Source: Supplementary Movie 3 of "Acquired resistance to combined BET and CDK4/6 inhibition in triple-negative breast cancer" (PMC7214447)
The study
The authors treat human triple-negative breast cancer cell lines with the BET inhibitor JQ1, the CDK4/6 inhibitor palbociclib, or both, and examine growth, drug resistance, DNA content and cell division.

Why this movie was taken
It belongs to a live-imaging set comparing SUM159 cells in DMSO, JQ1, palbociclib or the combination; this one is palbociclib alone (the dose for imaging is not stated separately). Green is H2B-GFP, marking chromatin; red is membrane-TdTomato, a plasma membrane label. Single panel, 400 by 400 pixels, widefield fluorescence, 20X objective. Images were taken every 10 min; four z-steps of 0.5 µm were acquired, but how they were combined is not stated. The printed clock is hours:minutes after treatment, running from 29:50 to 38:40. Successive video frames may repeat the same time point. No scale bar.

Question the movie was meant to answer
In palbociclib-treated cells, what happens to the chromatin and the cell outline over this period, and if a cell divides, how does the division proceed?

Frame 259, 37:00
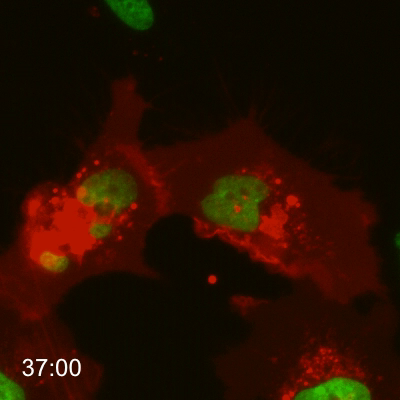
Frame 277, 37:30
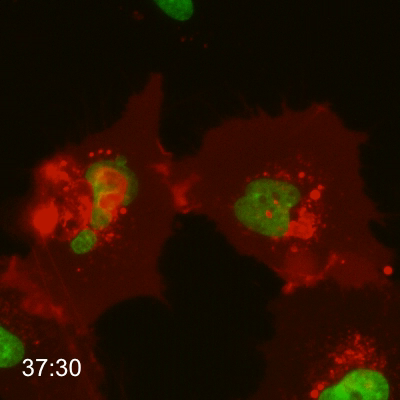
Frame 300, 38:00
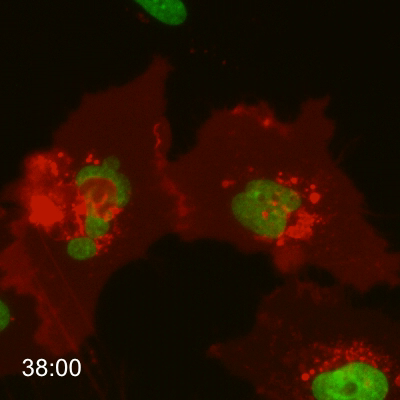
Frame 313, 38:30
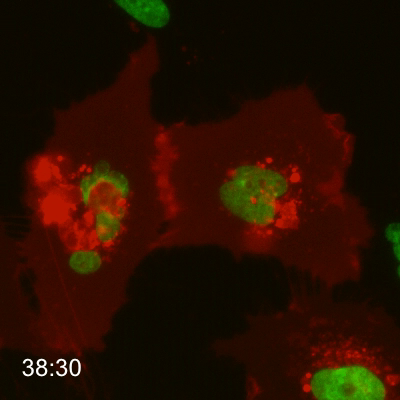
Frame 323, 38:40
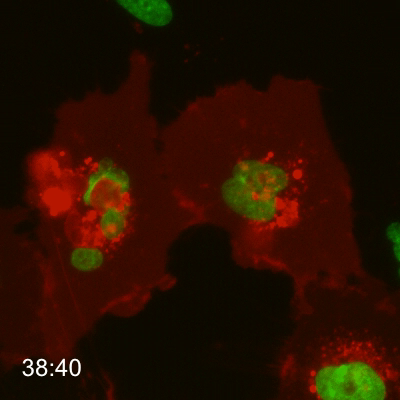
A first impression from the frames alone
A membrane-lined compartment moulds one daughter nucleus into a crescent within about 20 minutes and then stays for over an hour. Seen: at 37:10 H2B-GFP fills a broad, smooth outline. By 37:30 a folded membrane-TdTomato body occupies most of the nucleus, and from 37:40 to 38:40 chromatin arches over it. By 38:30-38:40 the arch is thinner and its inner edge brighter, as if chromatin were packed against the compartment. Known: a crescent-shaped host nucleus is typical when a large vacuole or an engulfed cell presses on it. Inference: the compartment is a large vacuole, an engulfed body, or a deep nuclear invagination. Smaller membrane bodies dented the same nucleus at 34:00 and 35:30-36:00, so it may be weak or repeatedly loaded. Four closely spaced widefield z-steps cannot separate inside from above.

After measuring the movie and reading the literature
Membrane-bound body squeezes a daughter nucleus into an arch
In one daughter cell of one faulty division under palbociclib, DNA in an already lobed nucleus was displaced into an arch around a large membrane-rimmed body within one 10-minute step, and the arch lasted until the movie ended.

What cannot be settled comes first. This is one event, in 1 of 2 daughters of one division in the only palbociclib movie, and 0 of 5 other movies show it in a sampled survey. No vacuole, lysosome or envelope marker and no optical sectioning exist, so the identity of the body and any pushing force are untested.

The displacement itself is real. After an abnormal mitosis the left daughter keeps a bilobed nucleus and a micronucleus. At 37:20 the main nucleus is filled with H2B apart from small gaps. At 37:30 a folded bright TdTomato body lies in it and chromatin has moved to the edge. With each time point held six frames, this took at most 10 minutes, and it lasted at least 70.

Could bright membrane merely lie over an intact nucleus? H2B inside the body falls to 27-38% of the arch from 37:40 (54% at onset). The micronucleus keeps its mean signal under near-saturated red (75.7 versus 76.3). Its total was 20% lower then, while it was also smaller and growing, so slight masking is possible, but not enough. Two measures were weaker than I first took them. The chromatin-poor share of the hull at 37:30 is within this nucleus's earlier range and exceeds it only from 37:40. Total H2B varied 17% before the event, so its 3-11% fall proves neither loss nor conservation. The late bright inner edge is real, as the sibling region's sharpness stays flat.

Two details were missed by the first reader. A chromatin-dim bud appears on the outer side in the same step. And the nucleus was already lobed and had been dented before, twice reversibly.

The plainest account is a cytoplasmic membrane compartment wedged into a nucleus already lobed by bad division; similar rimmed bodies lie beside it. An engulfed fragment, or a lobed nucleus opening by itself, remains possible. Lobing alone is not sufficient: the sibling's notch smoothed out, and lobed JQ1 nuclei surround no visible body, though red is clipped there.

The paper does not describe it in the text searched, and Fig. 5e ends before it. Supplementary figure pages were not opened. The nearest opened paper reviews crescent nuclei around engulfed cells; plasma-membrane-labelled giant vacuoles are also known. What remains new is the filmed onset in one post-missegregation nucleus: a single clear case of a familiar kind.

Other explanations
(a) Engulfed fragment or debris, about 20%. For: a bright red body clings to the mother and then this daughter until about 34:50; bright red masses abut the nucleus by 36:30-37:00. Against: no compact H2B inside; not followed into the compartment, so not excluded.
(b) The lobed nucleus opened, folded or rotated on its own or by cytoskeletal pull, membrane filling the gap, about 15%. For: already two lobes with a neck; the hull measure at 37:30 is within its earlier range. Against: the upper lobe itself hollowed in one step and follows a smooth membrane contour.
(c) Optical overlap above an intact nucleus, about 3%. Against: 62-73% local H2B loss after onset, versus at most about 20% possible masking.
(d) Focus, clipping or splice artefact, about 2%. Against: stable sibling sharpness, few clipped pixels, 8 consecutive time points.

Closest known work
Nearest opened: PMC10907354 (read in passages), entosis review: crescent outer nucleus around a large vacuole; its text also relates 'signet ring' cells to vacuoles that change nuclear shape. Same: crescent nucleus around a membrane-bound body. Differs: a whole inner cell there; no inner nucleus here.
PMC11542918 (read in passages): giant vacuoles from a macropinocytosis-like process, filmed with H2B and a plasma-membrane marker. Same: label strategy, vacuole fusion. Differs: suspended, actin-disrupted MCF-10A; adherent cells did not form them.
Not opened, abstract or opening only: PMC6756094 (palbociclib trapped in acidic vesicles); PMC12240792 and PMC11001778 (abemaciclib, lysosomal dysfunction or vacuoles); PMC5362417 (late endosomes in nuclear envelope invaginations); PMC4377574 (invadopodia indent nuclei).
Left as new: only the filmed onset (under 10 min), in one post-missegregation bilobed nucleus, with a bud in the same step.

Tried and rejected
Masking by red: up to about 20% not excluded, but far too small to explain the loss. Global defocus: rejected with sibling region. Splice or repeated frames: only regular six-frame holds. Hull share as proof of onset: fails at 37:30 taken alone. Integrated H2B as proof of conservation: too noisy. Fixed-threshold segmentation: lobes and micronucleus merge or split. Origin from attached debris: not traceable by eye at 10-min sampling, and no tracking was computed. Repeat in other movies: none seen.

